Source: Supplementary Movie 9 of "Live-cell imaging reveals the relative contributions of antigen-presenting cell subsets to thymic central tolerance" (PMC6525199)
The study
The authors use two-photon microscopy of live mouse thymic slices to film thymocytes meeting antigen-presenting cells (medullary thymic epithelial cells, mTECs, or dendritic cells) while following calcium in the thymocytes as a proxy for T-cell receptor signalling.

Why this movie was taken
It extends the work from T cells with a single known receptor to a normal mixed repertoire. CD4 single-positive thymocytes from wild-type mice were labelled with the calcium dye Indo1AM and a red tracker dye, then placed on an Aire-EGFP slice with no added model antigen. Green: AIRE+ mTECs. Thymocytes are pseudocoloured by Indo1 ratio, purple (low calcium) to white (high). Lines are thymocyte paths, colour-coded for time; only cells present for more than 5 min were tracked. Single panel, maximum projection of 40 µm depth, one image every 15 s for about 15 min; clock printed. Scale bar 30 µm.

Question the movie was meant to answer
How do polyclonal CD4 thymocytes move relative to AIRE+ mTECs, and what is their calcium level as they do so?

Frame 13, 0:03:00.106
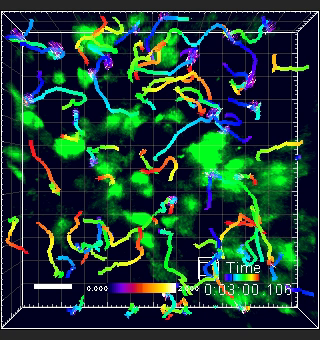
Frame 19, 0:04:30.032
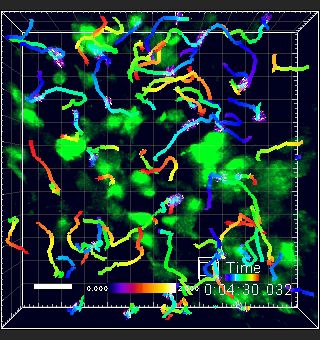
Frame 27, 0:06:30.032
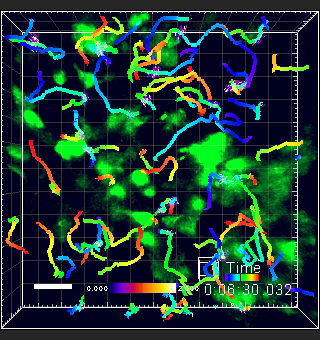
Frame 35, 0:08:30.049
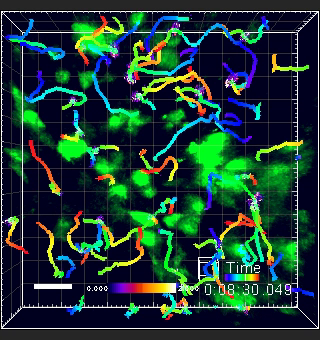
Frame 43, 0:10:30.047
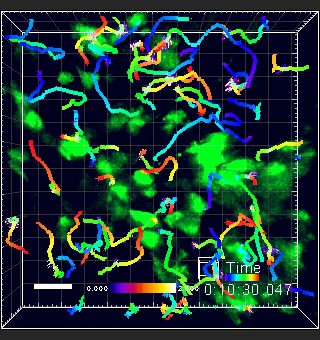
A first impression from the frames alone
AIRE+ mTEC cluster extends a lobe, with small EGFP+ particles beyond its edge. The notes treat AIRE+ mTECs as a largely stationary network, but the edge of the large cluster remodels. Small EGFP+ specks lie just off this flank in early frames (e.g. frame 7). Around frames 27-31 a pointed process and separate specks are visible within about 10 µm of the edge. From about frame 33 a rounded lobe sits on this flank; it is still there, and looks almost separate, by frame 60. Isolated specks recur around frames 36-48. EGFP here reports Aire-driven expression, so specks outside the body could be thin processes cut by the optical sections, shed cytoplasmic fragments or apoptotic bodies, or EGFP taken up by an unlabelled phagocyte. Antigen transfer from mTECs to dendritic cells is established, but particle release is only inferred here. Alternatives are a second, moving AIRE+ cell, slow focus drift, or noise close to the display threshold.

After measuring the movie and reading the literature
Thymus cell's wobbling green fleck, perhaps attached
One bright thymus epithelial cell or cell cluster keeps one small green fleck wobbling within a few micrometres of its edge for ten minutes, more likely the tip of a thin arm than a released particle though the join is rarely visible, and its apparent new lobe is mostly an older wedge exposed as the flank beside it lost signal.

Thymic epithelial cells that express AIRE make self-antigens, and dendritic cells acquire some of them. The first reader saw a large AIRE+ cluster put out a lobe, with small green particles beyond it, and asked whether material was being released.

The test that would decide this, whether fleck and cell are joined in the original z-stack, cannot be run here. The nearest proxy mostly goes against a join: fleck and body are connected at a bright threshold in only 2 of 42 frames.

What is seen is one fleck beside one cluster. It is present in 42 of 42 frames from 7 to 48, against a 2% background rate, so it is not noise; drift is small. It stays within about 6 um, which suits either a tethered tip or debris held in tissue. It looks continuous with the cell in frames 1-3, is partly bridged in 7 of 42 frames, and points at the body in 32 of 37 frames, though the body lies along the image's horizontal axis and a horizontal stretch was not excluded. Planes were 5 um apart, so a thin arm should look broken. I put a process of this cell at about 50%, a shed fragment at 20%, another AIRE+ cell at 15%, and EGFP in a phagocyte or autofluorescence at 12%.

Other movies help little. Lasting specks occur in 2 of 3 (Movie 2, 3 of 141 tracks; Movie 4, 14 of 103), but some look like small cells. Movie 5 gave 0 of 12, although by eye strands there break up and rejoin.

The lobe is mostly an older wedge. Its tip shows no sustained advance to frame 58, with brief excursions of up to 5 um in one row, while the flank below loses green. A small knob on top is new. The split at the end is a shallow dip beside a grid line.

The fleck is lost at frame 49, just after a thymocyte arrives: one event, about 10% by chance, cause untested.

Fig. 6a is frame 39 of this movie and shows lobe and fleck without comment. Figs 1, 2, 3, 5 and the supplementary figure pages were not viewed; text and supplement were searched by keyword. The nearest paper opened, PMC6765001, shows branched mTECs as static shapes. What remains is a modest live view of one fleck, neither proving nor excluding particle release.

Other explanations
1. Shed cytoplasmic fragment or apoptotic body held near the cell, about 20%. For: gap in most of frames 30-48, compact in 42-47, confinement does not exclude it. Against: continuity in frames 1-3, bridging in 20-25. No death marker; untested.
2. Process or edge of an overlapping AIRE+ cell, about 15%. For: a saturated cluster in projection. Against: points at this body. Untestable here; could also explain the lobe.
3. EGFP inside an unlabelled phagocyte, or autofluorescent debris, about 12%. For: antigen transfer is established; cut slice. Against: no independent migration. No DC label; untested.
4. Noise, drift or compression, about 3%. Against: 42 of 42 frames, 2% null, small drift, and the fleck is in the sharper published still.
Loss at frame 49 (1 event): clusters of >=7 thymocyte pixels lie within 8 px in frames 48-53 only; peak green drops from 212 to 57. Chance overlap with a window of about 10% of the movie is plausible; displacement, retraction or leaving the volume are not separated.

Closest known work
NEAREST OPENED: PMC6765001. Confetti labelling shows mTECs in a continuum of shapes, from larger and extensively branched to smaller and non-branched. Same: mTECs bear branches. Differs: static 3D shape in the part read, no Aire reporter. Left as new: a ten-minute view of one small EGFP+ fleck beside one AIRE+ cluster in a live slice, without proof that it is a branch.
PMC8803313 (opened in part): antigen transfer from TECs to thymic DCs with fluorescent reporters; cites Koble and Kyewski 2009 and Perry 2018 for endocytosis of apoptotic bodies. No released particle filmed in the passages read.
PMC4507453 (opened in part): review; apoptotic bodies, nanotubes or exosomes could carry antigen; human thymic exosomes mostly 30-100 nm, far smaller than this fleck.
PMC9197411 (opened in part): same group, pCX-EGFP slices, thymocyte migration; no mTEC process dynamics found.
PMC4811443 (search abstract only): transfer from thymocyte to TEC.
Nine searches gave no live film of mTEC processes; they match open titles and abstracts only.

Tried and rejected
Fixed-threshold tracking broke up where the fleck crossed a grid line or merged with the body; difference-of-Gaussian tracking replaced it. The whole-field tracker followed the known fleck for 14 frames only in its longest track, so its counts are rough and its zero in Movie 5 proves nothing. The nearest-thymocyte test first counted the fleck's own pixels as thymocyte; only clusters of >=7 px were used. Green carried by the thymocyte was looked for and not found (0-5 greenish pixels per frame), but the pseudocolour overlay makes this weak. Neighbour centroids were disturbed by overlays; in particular the large cell at left shifted by 7.6 px, more than the registration drift, which may be real motion or overlay. A scan-direction control for the fleck's elongation was not run.

